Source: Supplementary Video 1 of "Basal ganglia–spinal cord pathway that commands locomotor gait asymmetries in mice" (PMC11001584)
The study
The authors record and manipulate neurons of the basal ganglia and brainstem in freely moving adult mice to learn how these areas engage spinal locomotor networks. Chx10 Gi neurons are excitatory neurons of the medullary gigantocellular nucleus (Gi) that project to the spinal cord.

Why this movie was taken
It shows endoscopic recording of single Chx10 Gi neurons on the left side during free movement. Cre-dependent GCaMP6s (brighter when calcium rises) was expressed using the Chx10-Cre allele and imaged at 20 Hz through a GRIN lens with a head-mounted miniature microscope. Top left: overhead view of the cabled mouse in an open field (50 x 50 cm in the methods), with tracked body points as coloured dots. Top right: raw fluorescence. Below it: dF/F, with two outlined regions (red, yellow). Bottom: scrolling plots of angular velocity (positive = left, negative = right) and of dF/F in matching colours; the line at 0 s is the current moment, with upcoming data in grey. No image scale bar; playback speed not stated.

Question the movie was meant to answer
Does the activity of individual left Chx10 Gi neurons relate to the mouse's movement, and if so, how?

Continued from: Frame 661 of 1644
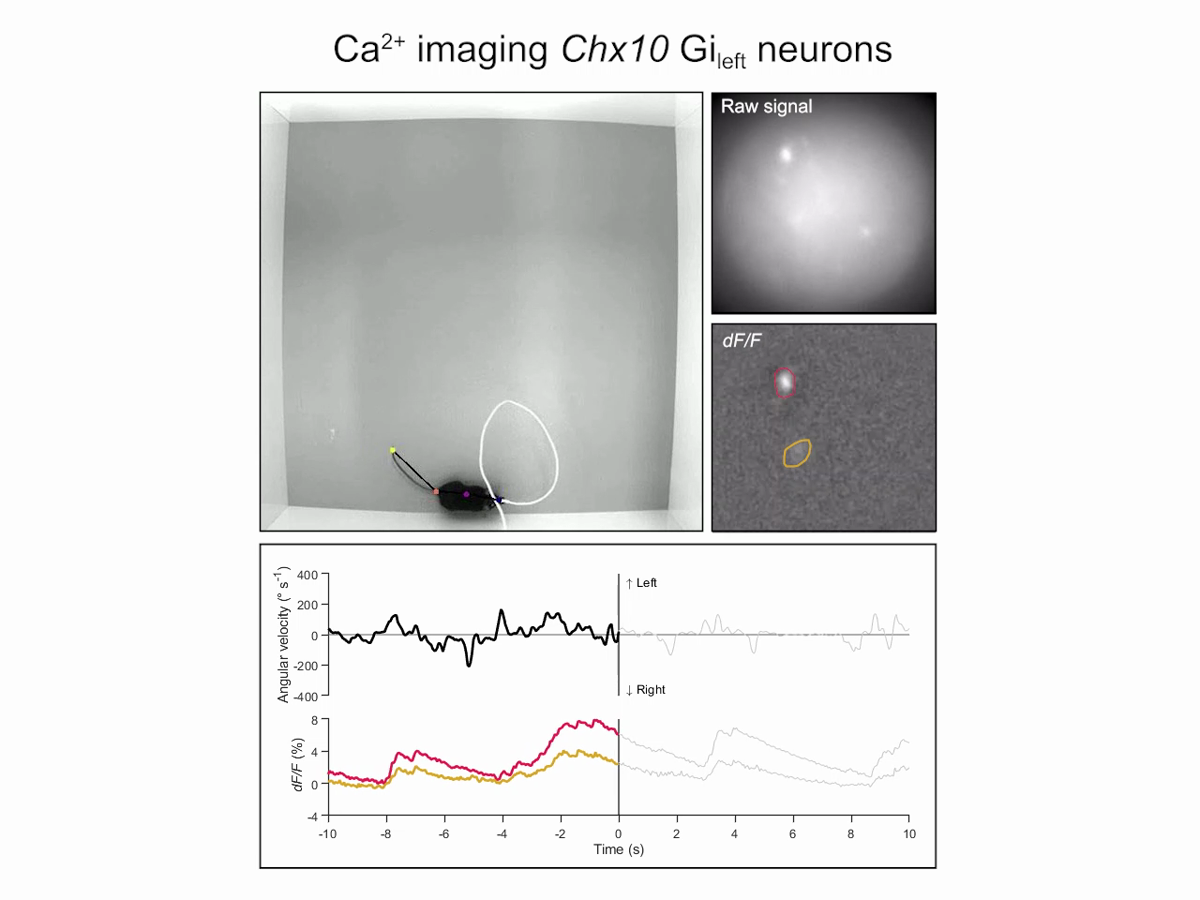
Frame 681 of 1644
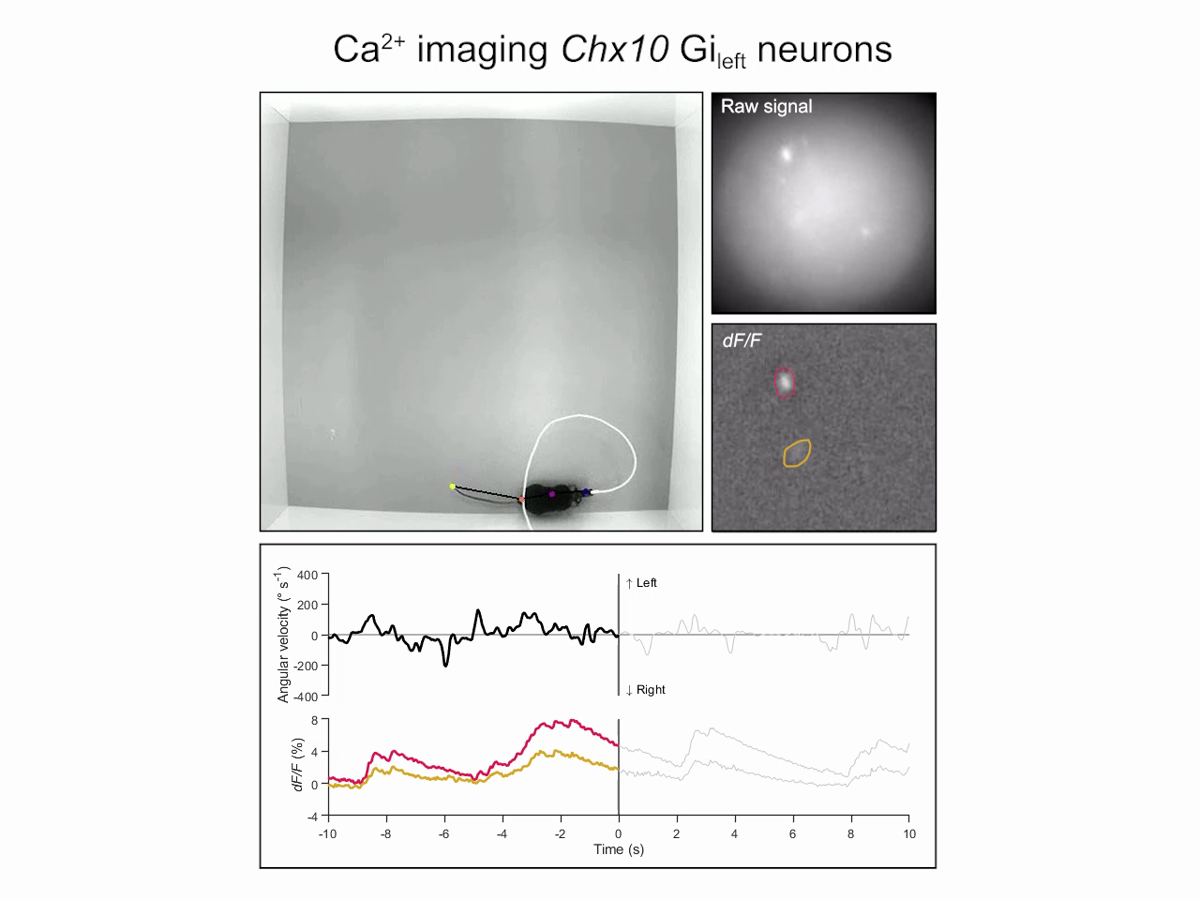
Both left Chx10 Gi neurons keep losing calcium as the mouse walks straight on, so the strong recruitment of the large left turn is over. In about 0.8 s the animal covers roughly 11 cm along the wall, while the stronger cell falls from about 6% to 4.7% dF/F and its neighbour from about 2.4% to 1.7%.

The body axis does drift left by about 15°, in slow rotations mostly under 50°/s, yet neither cell shows a clear upward step. Small steering adjustments therefore seem to need little drive from these two cells, in line with responses that grow with the extent of a turn. The stronger signal is falling more slowly than after the earlier wall turn, on course to halve in about 2 s rather than 1 s. Some weak firing may persist, perhaps with the leftward drift, or the cell may clear a larger calcium load more slowly. A right swing near 130°/s is due in about 1 s, before the next left turn.

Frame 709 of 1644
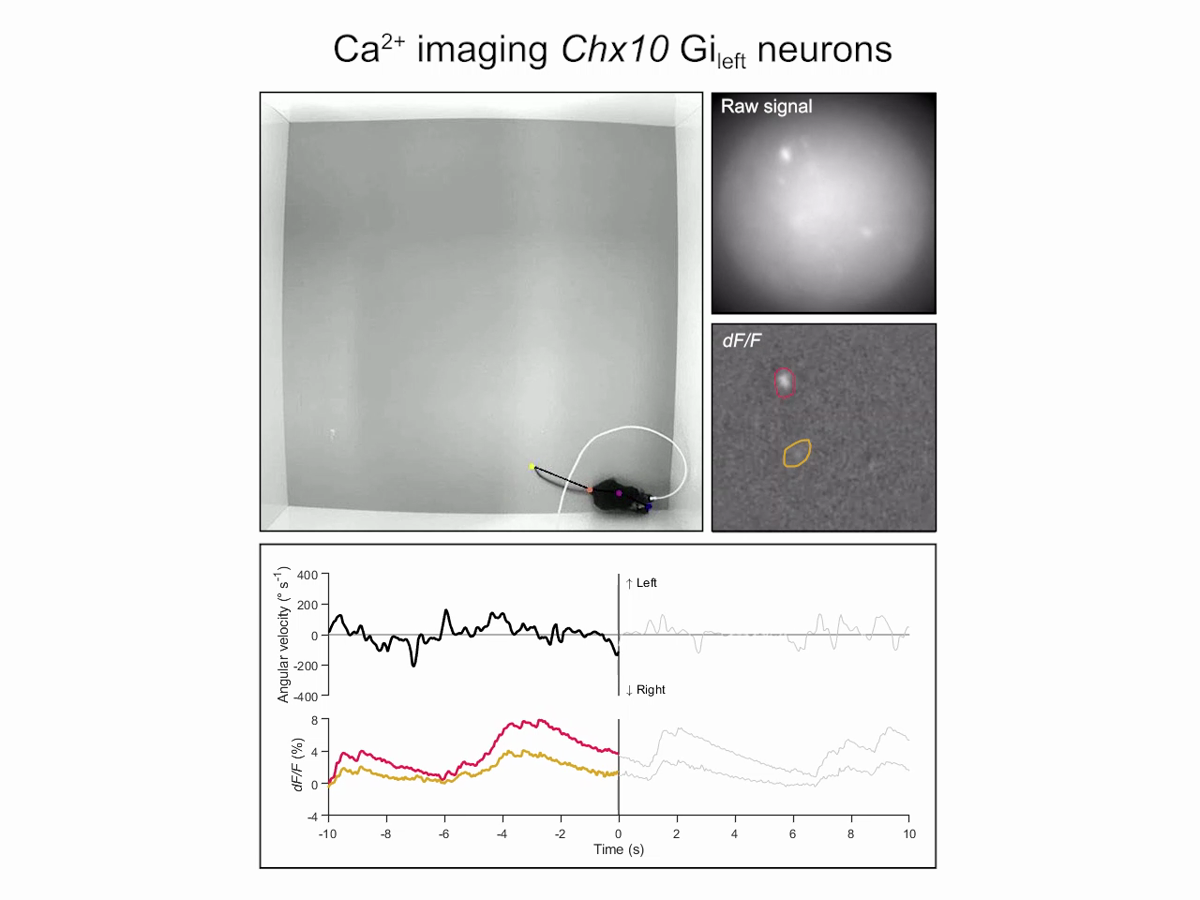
Both left Chx10 Gi neurons stay without clear new recruitment as the mouse walks toward the corner, slows and begins turning its head right. Over about 1.1 s it advances roughly 8 to 9 cm, while the stronger cell falls from about 4.7% to 3.7% dF/F and its neighbour from about 1.7% to 1.3%. Only in the last few tenths of a second does rotation build rightward, to about 130°/s. The snout leads and the trunk has barely followed, so this head-led start resembles the left turns in form, but not in these cells' response. Because GCaMP6s lags spiking, the swing is too recent to judge alone, but the upcoming trace shows no rise following it.

The stronger signal's fall is now slow, on course to halve in about 3 s, yet the upcoming trace steepens after the right swing. That hints at weak firing during the walk that then stops, rather than slow clearance alone. The next left swing, about 1 s away, precedes a large rise in both cells.

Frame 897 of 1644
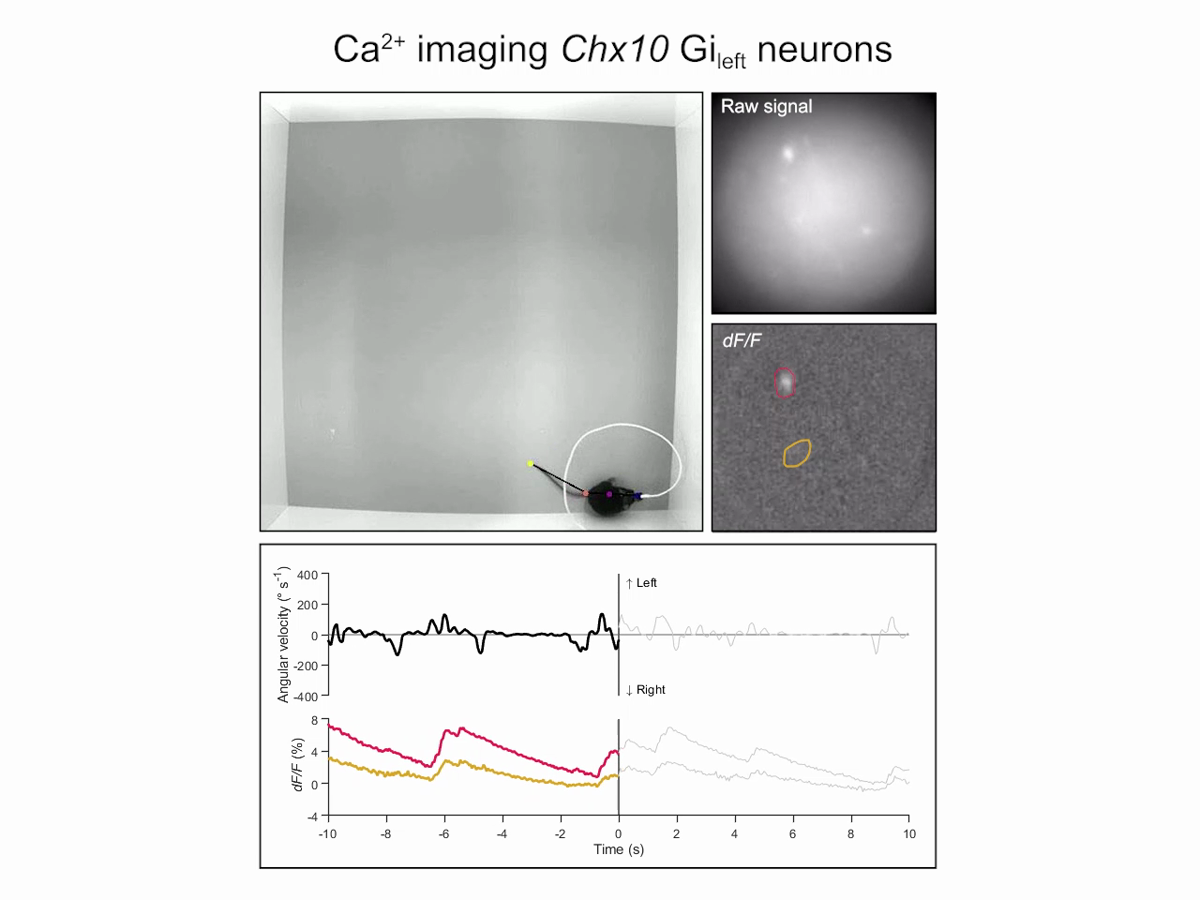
Both left Chx10 Gi neurons fire with two new left swings, although the mouse never leaves the corner, so bending left recruits them without forward travel. After the right swing ends, the mouse holds its head bent right for about 1 s while both signals keep falling. The first left swing then carries the snout about 45° left, from a rightward through to a leftward bend, in two bursts of about 90 and 125°/s; the stronger cell climbs from about 2% to 7% dF/F and its neighbour from about 0.5% to 3%. Firing therefore accompanies the return from a right bend as well as the bend beyond it. The mouse swings partly back right, then holds a mild leftward bend almost motionless for nearly 3 s while both signals decay. As before, the cells seem to signal the turning movement rather than a maintained posture, on either side, or stillness.

A later right swing near 100°/s brings no clear rise, but a left swing near 130°/s, lasting under half a second and turning the mouse less than 20°, lifts the stronger cell from about 1% to 4% and its neighbour from slightly below zero to 1%. This weakens my suggestion that response size follows turn extent: brief left swings can evoke quite different responses, perhaps depending on how the head and trunk bend.

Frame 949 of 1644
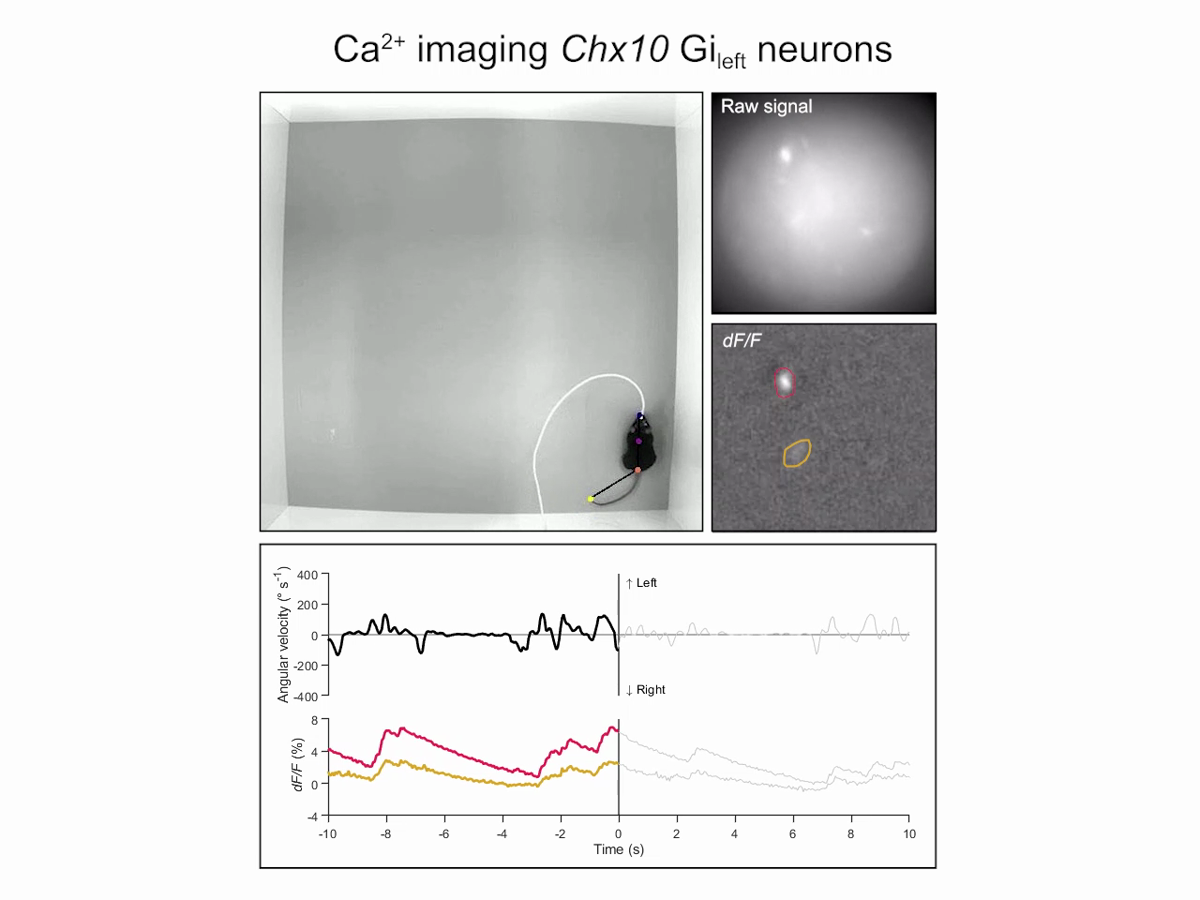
Both left Chx10 Gi neurons fire in two further bouts as the mouse turns about 90° left out of the corner, adding calcium before the previous load has cleared. First the head bends left at about 125°/s, lifting the stronger cell from about 4% to 5.5% dF/F and its neighbour from 1% to 2%. As rotation slows and the trunk comes into line, both signals dip, so the follow-through seems to need less firing than the head-led start. A second, broader left swing, similarly fast but lasting about 0.7 s, then carries the animal around to face along the adjoining wall, and the cells climb to about 7% and 2.6%.

The high peak therefore partly reflects summation: the second bout itself adds about 3%, roughly twice the first. Between these two swings duration matters more than peak speed, though the preceding brief swing also added 3%, so the relation is not fixed. A rightward correction near 100°/s has just begun, and the upcoming trace shows only decay after it.

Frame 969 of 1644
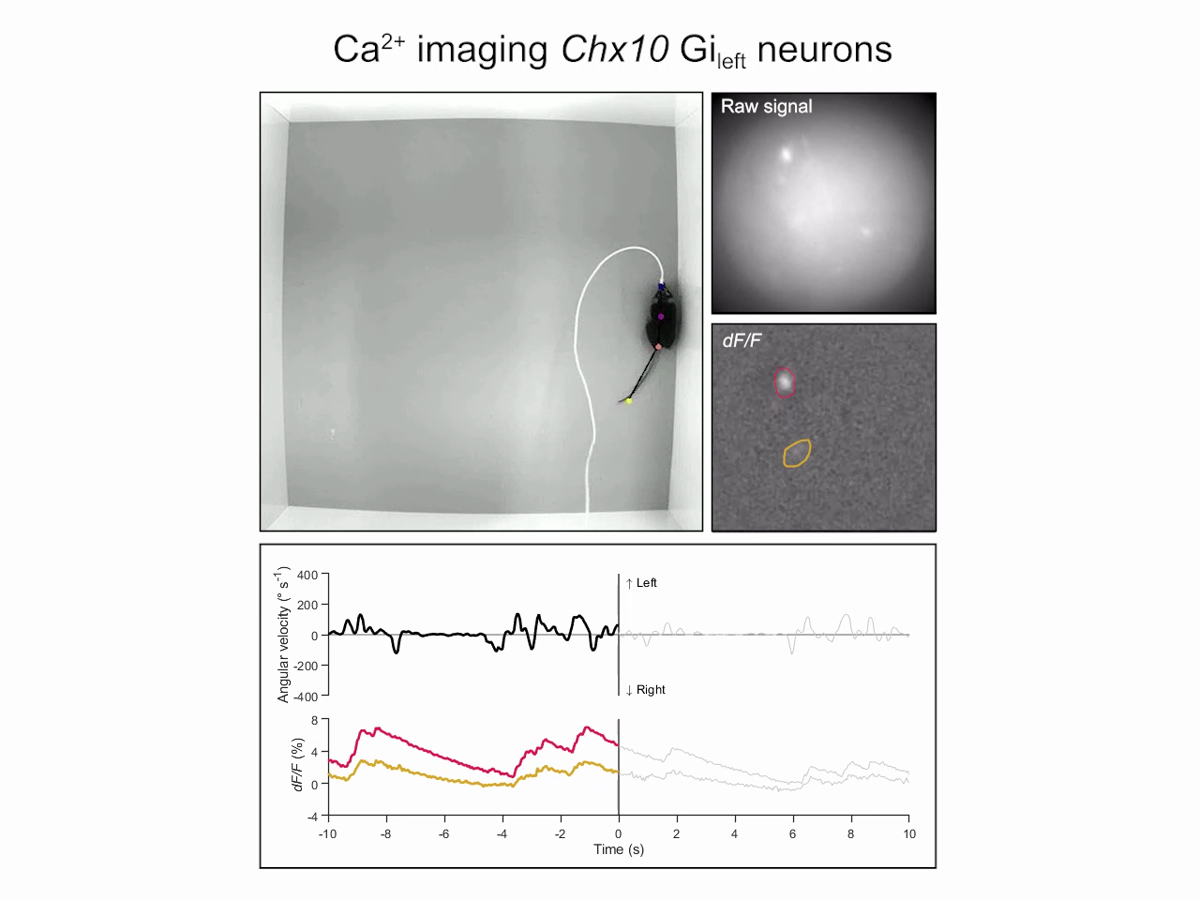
Both left Chx10 Gi neurons lose calcium as the mouse sets off briskly along the wall, so even its fastest walking yet in these notes, just over 20 cm/s, does not recruit them clearly. It covers roughly 14 cm in 0.8 s, while the stronger cell falls from about 6.5% to 4.7% dF/F and its neighbour from about 2.5% to 1.4%.

The rightward correction ends quickly: the body tilts about 10° toward the wall, then swings back left in two small rotations of about 50 to 60°/s to run parallel with it. Neither cell steps up clearly. These leftward corrections may be too slight to drive them, or left to other Chx10 Gi cells, though the last one is too recent for slow GCaMP6s to settle.

The neighbour is falling on course to halve in about 1 s, against nearly 2 s for the stronger cell. A signal made only of the stronger cell's scattered light should decay in parallel, so this modestly favours genuine shared recruitment, although a baseline offset could also separate the rates.

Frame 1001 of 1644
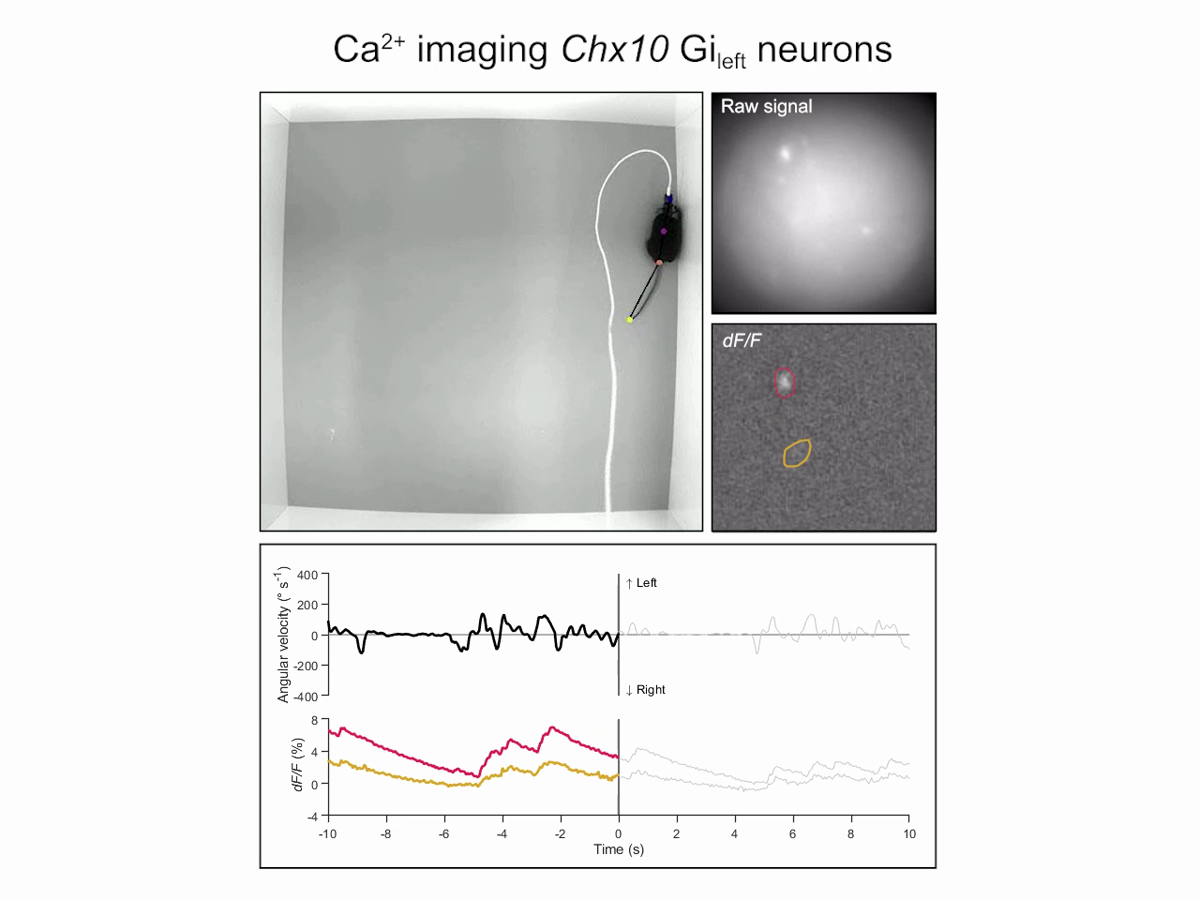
Both left Chx10 Gi neurons go on losing calcium as the mouse finishes its walk, stops beside the wall and makes a small rightward swing. It covers about 10 cm in the first 0.8 s or so, then barely advances for roughly 0.4 s, while the stronger cell falls from about 4.7% to 3.2% dF/F and its neighbour from about 1.4% to 1%. The decay runs through the stop without a clear change in slope, so these two cells show no strong firing tied to halting. That is informative because, in other work, bilateral Chx10 Gi activation stops locomotion; this stop probably relies on other cells or pathways, although weak or very recent firing could be missed.

The last leftward correction, near 60°/s, was too recent to judge before. No clear rise has followed it, so such slight steering seems to need little from these cells. The rightward swing, near 75°/s, turns the snout slightly toward the wall and also adds no clear calcium. A modest left swing due in about half a second, with a rise in both traces, will test recruitment from a near standstill.

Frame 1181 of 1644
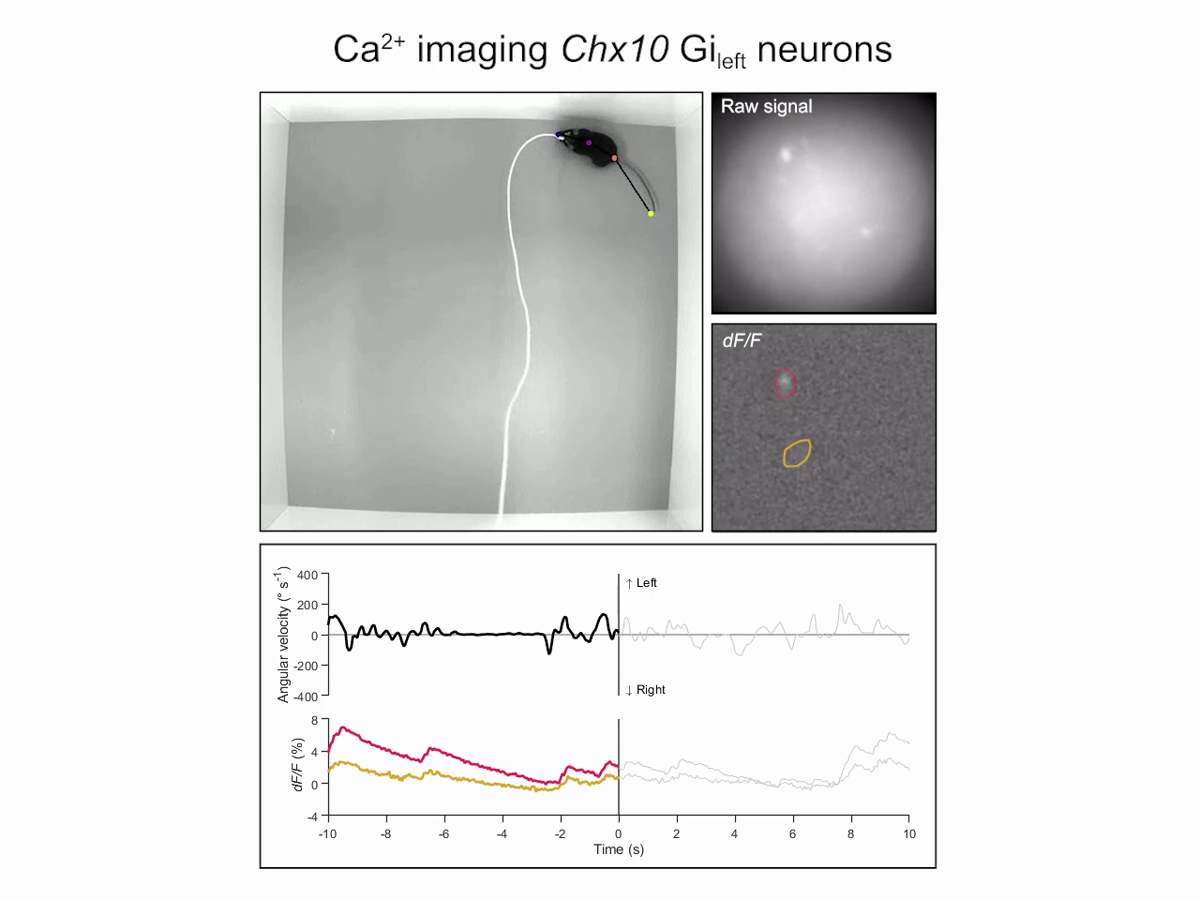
Both left Chx10 Gi neurons fire when the mouse bends left from a near standstill, fall silent while it holds still, then fire again as it turns out along the adjoining wall. The first swing, near 75°/s, mainly bends the head without forward travel; the stronger cell rises from about 2.7% to 4.3% dF/F and its neighbour from about 0.6% to 1.5%, so even a modest leftward movement can recruit them.

The mouse then keeps that bend almost motionless for about 3.5 s, and the stronger cell falls to about zero and its neighbour to about -0.8%, so these cells sustain neither the posture nor the halt. The stronger signal takes about 1.1 s to fall from 2.4% to 1.2%, as it did earlier while the mouse walked, and larger loads fell proportionally more slowly in both states. Slow decay during walking therefore need not mean residual firing.

A right swing near 115°/s then adds nothing. As walking resumes, two left swings of about 115 and 130°/s lift the stronger cell by roughly 2% and 1.5%, with smaller rises in its neighbour. Restarting may contribute to the first rise, but the earlier bend in place shows it is not required.

